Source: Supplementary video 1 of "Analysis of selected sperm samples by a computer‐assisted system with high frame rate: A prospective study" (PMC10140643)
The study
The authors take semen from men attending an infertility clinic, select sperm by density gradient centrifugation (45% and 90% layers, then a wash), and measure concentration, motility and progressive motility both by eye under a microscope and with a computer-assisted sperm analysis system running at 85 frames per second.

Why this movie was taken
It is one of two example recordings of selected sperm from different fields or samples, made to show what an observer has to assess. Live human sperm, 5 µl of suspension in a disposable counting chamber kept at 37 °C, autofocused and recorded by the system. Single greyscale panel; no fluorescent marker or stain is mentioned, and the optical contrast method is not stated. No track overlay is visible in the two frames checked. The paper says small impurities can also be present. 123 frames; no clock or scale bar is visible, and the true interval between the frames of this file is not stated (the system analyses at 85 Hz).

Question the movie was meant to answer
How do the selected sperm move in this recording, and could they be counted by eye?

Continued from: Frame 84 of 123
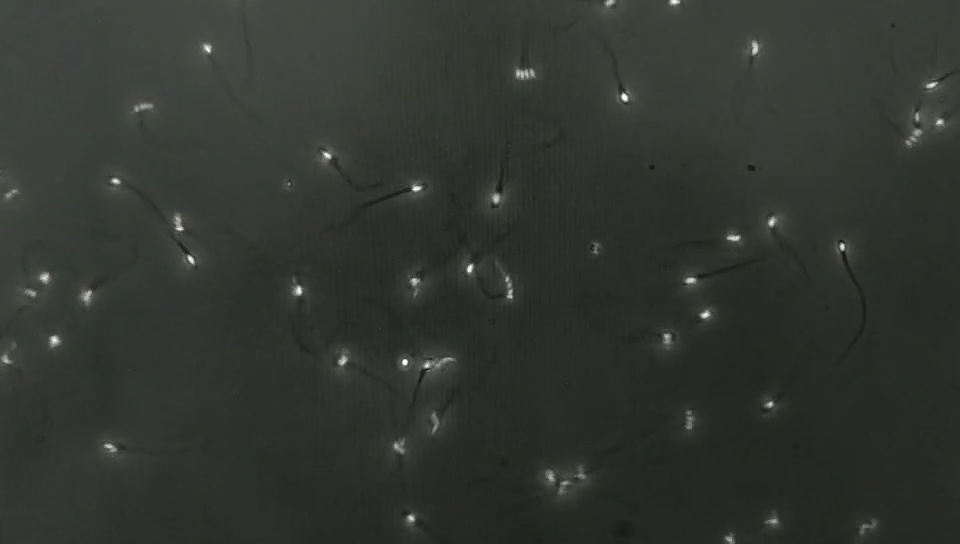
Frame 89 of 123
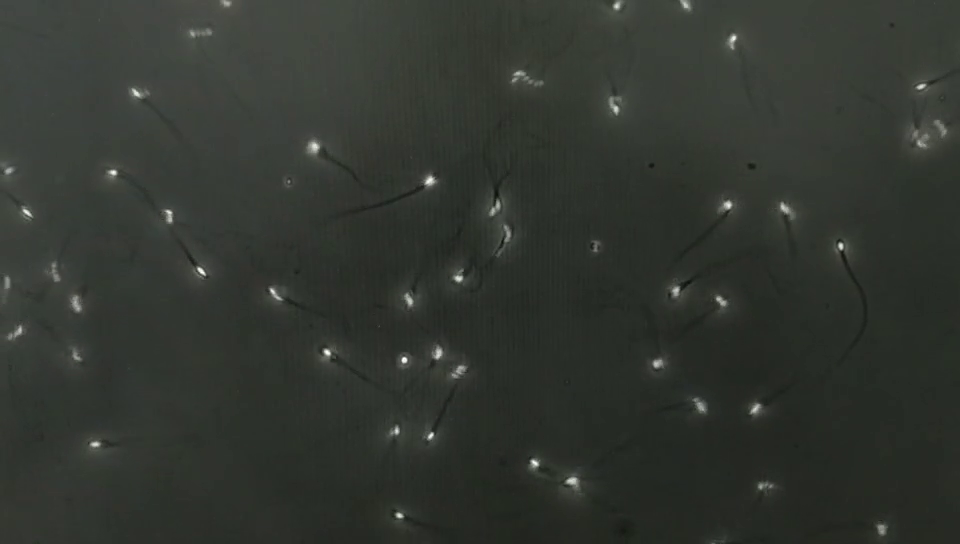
These sperm are again turning through brief bends, seen in several separated cells. On the far side, one swings sideways with a hooked tail, then points obliquely upward on a nearly straight flagellum; a neighbour below turns downward as its loop opens into a long arc. In the upper near-side field, another uncurls and trails its tail. Local, quickly relaxing bends fit uneven dynein-driven sliding better than flow.

The central cell that had paused opens its U-shaped tail and advances two to three head lengths toward an oncoming sperm. This weakens firm restraint, but its rear tail still lies near the neighbour's head, so brief adhesion remains possible.

Near the bottom, one long tail seems to join two heads, then a gap opens, favouring overlap. The immotile cell keeps its curve; its neighbour creeps farther away, its own tail trailing behind it. The low near-side swimmer gains about one head length.

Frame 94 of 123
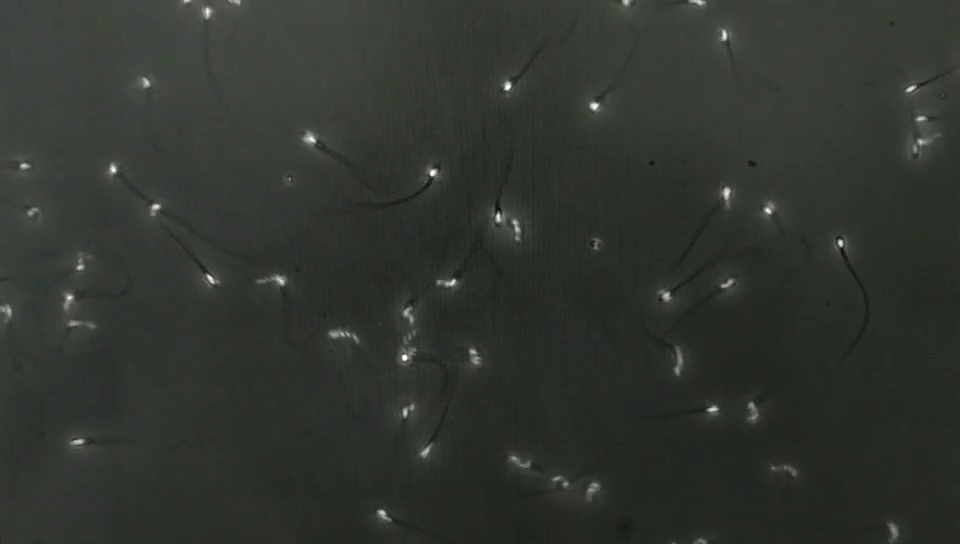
The round body near mid-field is again approached but does not hold a sperm fast. The sperm beside it swings its head toward the body, its flagellum bowing into a long arc, and ends with a comb of heads rising from the body's edge, just as it did around frames 23 to 27. Its tail seems to end at another head below, probably through overlap. A sperm on the near side of the body reverses without touching it, sweeping back and gaining only one to two head lengths, which fits uneven flagellar bending better than collision.

The central cell that had paused meets the oncoming sperm, and their heads end side by side. Its tail swings clear of the neighbour's head, weakening my suggestion of adhesion.

Near the bottom, the brighter of two heads resolves into two, so three sperm are now visible; overlap probably hid one, and a single-frame count would have missed it. The low near-side swimmer gains about one head length, while the immotile cell keeps its curve.

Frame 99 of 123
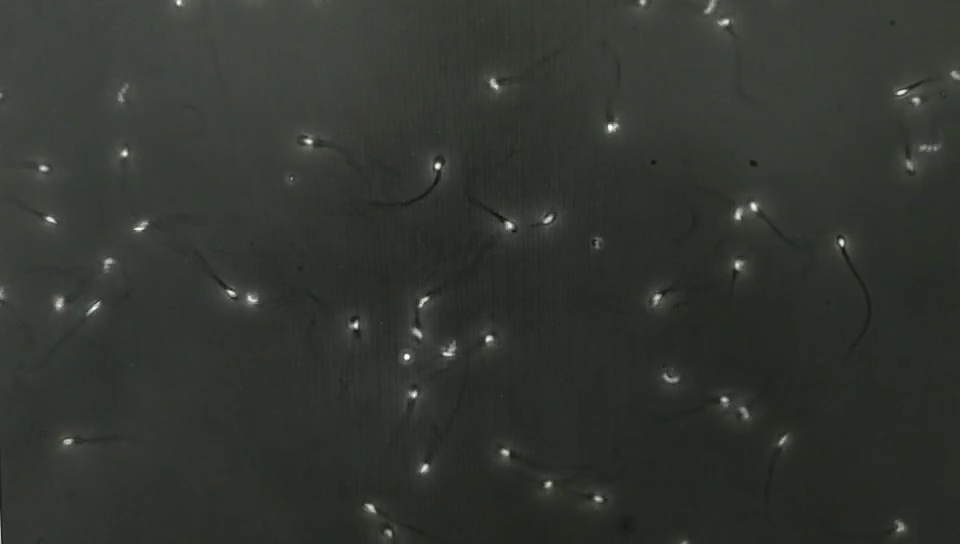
The sperm at the round body leaves it, as on the first pass. It moves clear of the edge and meets a sperm coming from the opposite side, its tail trailing above; one of the pair then departs obliquely through a long comb of heads while the other lingers. Which one left is uncertain, but neither binds and the body stays put. The head below keeps its own tail, confirming overlap.

The two central cells that met side by side also part, with one swinging away by one to two head lengths, so head contact caused no lasting adhesion. On the far side, another sperm briefly trails a straight tail, then sweeps its head around a tight arc almost in place. With no partner touching it, one-sided flagellar bending is the likelier cause.

The three sperm near the bottom now show as crisp, separate heads, confirming that count, while a second head appears beside another cell at the lower edge, by entry or overlap. The low near-side swimmer gains about one head length; the immotile cell keeps its curve.

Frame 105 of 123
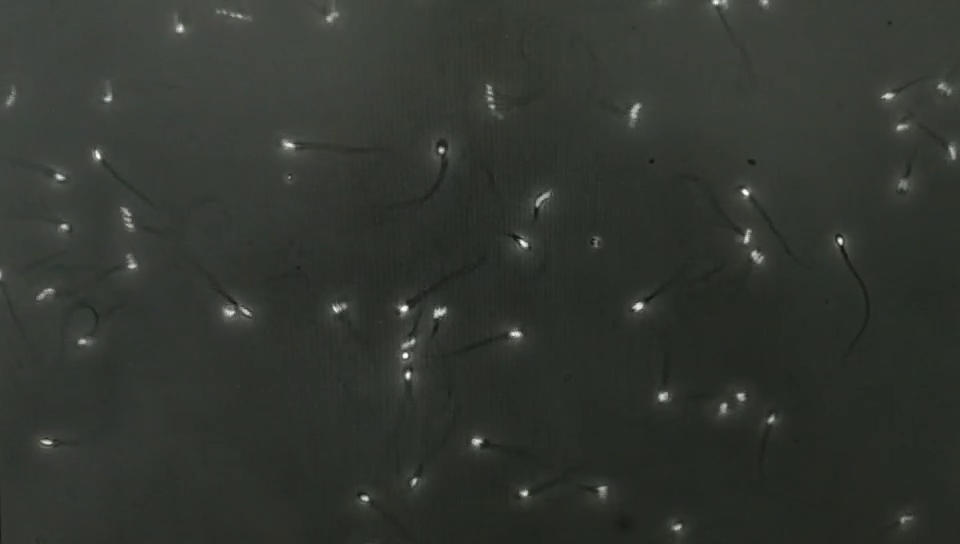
Two sperm now converge on the round body near mid-field, one from above and one from below, and end with their heads at opposite edges. The upper one keeps swinging its head there for several frames, so its flagellum is still driving it; whether either will stick is open, and the body does not move. Two neighbours meanwhile swim away with trailing tails.

On the near side of that body, one sperm runs through a full steering cycle without touching a partner: its head swings through a comb, a long tail straightens behind it, and the swing resumes. Farther toward the near edge, a cell with a straight tail sweeps its head around and curls its flagellum into a ring, again probably through one-sided dynein-driven bending.

Two near-side heads merge and then reappear crossed, briefly costing a count. The three bottom sperm remain distinct, though two overlap tails. The low swimmer gains one to two head lengths; the immotile cell keeps its curve.

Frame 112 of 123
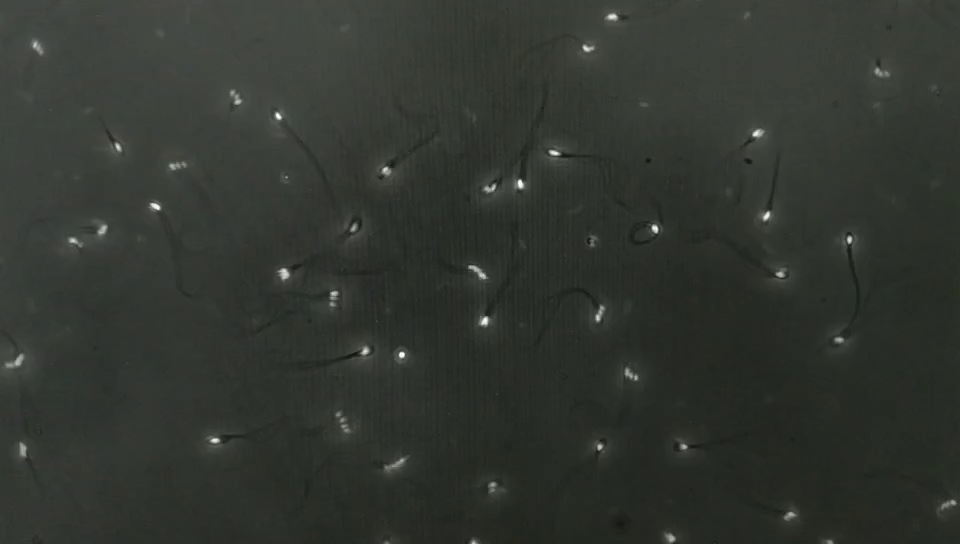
The sperm steer by bending their flagella until a second break, after which almost every motile cell is elsewhere while the round bodies and specks barely move. Before it, a central sperm swings its head through an arc and turns downward with its tail bowed behind, and the near-side ring persists. At the round body, the sperm that came from above slides round to the far edge, so it was not held where it first touched; both heads still flank the body when the clip is cut, so whether either would have stuck remains unknown.

The new layout matches what I described at frame 46: a mid-field ringed tail, nothing touching the central round body, and a neighbour at the tail of the supposedly immotile cell. The clip of about 66 frames has therefore restarted, as it did at frame 46.

The low near-side swimmer returns too, implying a run of roughly fifteen head lengths per clip. The supposedly immotile cell shifts back about one head length with a shallower curve, so it moves slowly within the clip, by weak beating or nudging.

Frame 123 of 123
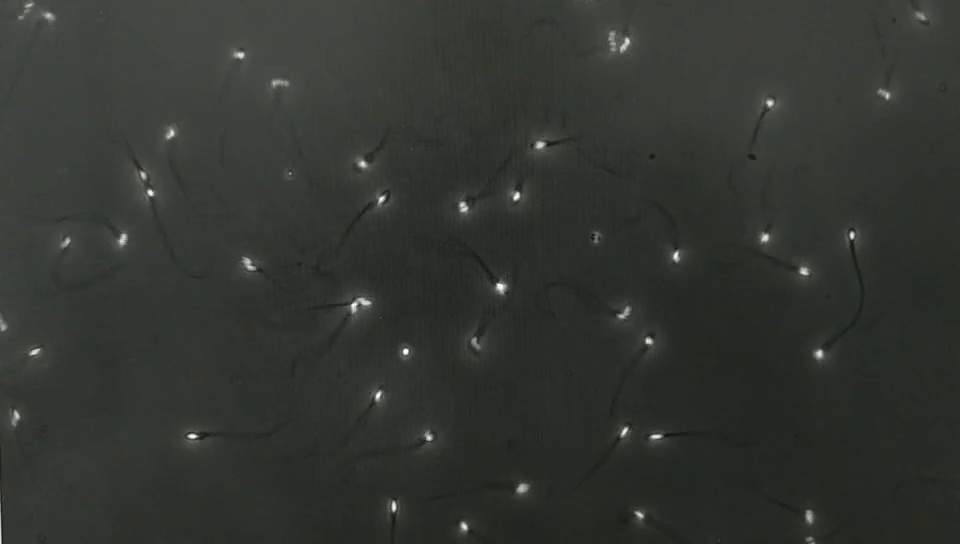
The sperm repeat the movements I described up to frame 57, as expected of a replayed clip. The mid-field ringed flagellum opens again, and its cell advances, then turns with its tail curving behind. The central cell again bends its tail into a U while mostly pivoting, then straightens it. This is the same reversible bending seen twice, so it adds no new evidence about how common such turns are.

The supposedly immotile cell keeps its curve, and its slight shift here is nearly that of the round bodies, so drift of the view explains most of it; drift does not explain the one-head-length change across the whole clip. Its neighbour's head moves outward but still lies at the far end of its tail, so nudging remains possible.

Nearly all of these selected sperm move, but they range from steady swimmers to cells that turn with little gain. Counting by eye seems feasible but error-prone: one pair overlaps beside the round body, and two others meet head to head with opposing tails. The replay could also make an observer count cells twice.

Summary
Each sperm is a self-propelled cell whose dynein motors slide the flagellum's microtubules, sending bending waves along the tail that push the head forward. A nearly straight trailing tail went with progress, and a strongly bent one with turning. The recording jumps near frames 46 and 112 to the same layout: it is one clip of about 66 frames, replayed. Frames 46–111 are the full pass, frames 1–45 its later part (matching frames 68–111), and frames 112–123 its start again.

Within that clip, a low near-side sperm swam almost straight at a steady pace (about six head lengths in frames 1–29, much the same in 65–89, and roughly fifteen over the whole clip). Others turned through hooks, U-bends or rings that soon relaxed (frames 46–57, 84–89). Head-to-head meetings ended in separation (frames 94–99). Only one sperm head held nearly the same place throughout a pass. This slow cell with the curved tail still moved about one head length relative to the round bodies over the full clip, almost all of it while a neighbour lay across or near the end of its tail, and it almost stopped once the neighbour was well clear.

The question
The movie answers partly. It shows clearly how the cells move: nearly all are motile, swim independently and range from steady swimmers (frames 1–29, 65–89) to cells that swing or turn with little gain (frames 23, 36, 99).

Counting by eye looks feasible for a paused frame (I estimated about 45 heads in frame 1) but unreliable in motion. Blended frames draw one head as a comb (frames 1, 65), crossings hide cells (frames 18–29, 89–94), and the replay invites double counting (frames 46, 68, 112). Sorting progressive from non-progressive cells is harder still. Without a scale or frame interval there are no speeds, and there are no reference counts against which to judge an observer's error.

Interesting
1. Rings and U-bends form and relax within a few frames, often without contact (frames 57, 84–89). This could be steering by calcium-modulated asymmetric beating, which is widely accepted for sperm (PMC5680276). Another possibility is a lapse in rolling about the long axis: in bull sperm rolling keeps an asymmetric beat on a progressive path (PMC8387022), and in mouse sperm sparse rolling turns cells abruptly even when calcium responses are blocked (PMC4354980). I am confident the bends reverse, but unsure of the cause or of hyperactivation, and the replay halves the evidence. Test by tracing flagella and head roll at true high speed with calcium imaging, with and without CatSper inhibition.

2. One sperm keeps a curved tail and barely moves, and its small sideways shift nearly ends once its neighbour has cleared its tail (frames 1–21 against 21–45, and 46–88 against 88–111, the same event replayed). This favours a cell nudged or dragged by its neighbour over weak motor output, but does not say whether it is alive. Confidence is moderate for the nudge, low for viability. Test by adding a viability dye and tracking isolated cells of this kind.

3. Sperm repeatedly meet heads, or touch a round body, and leave (frames 77–84, 94–99). This suggests little surface stickiness after selection, though some "contacts" may be passes at different depths. Confidence is moderate; of the last pair at the body, one slid round its edge, but both were cut off there by the restart (frames 45 and 111). Test with focus-resolved tracking, an anti-sperm antibody assay, and unselected semen for comparison.

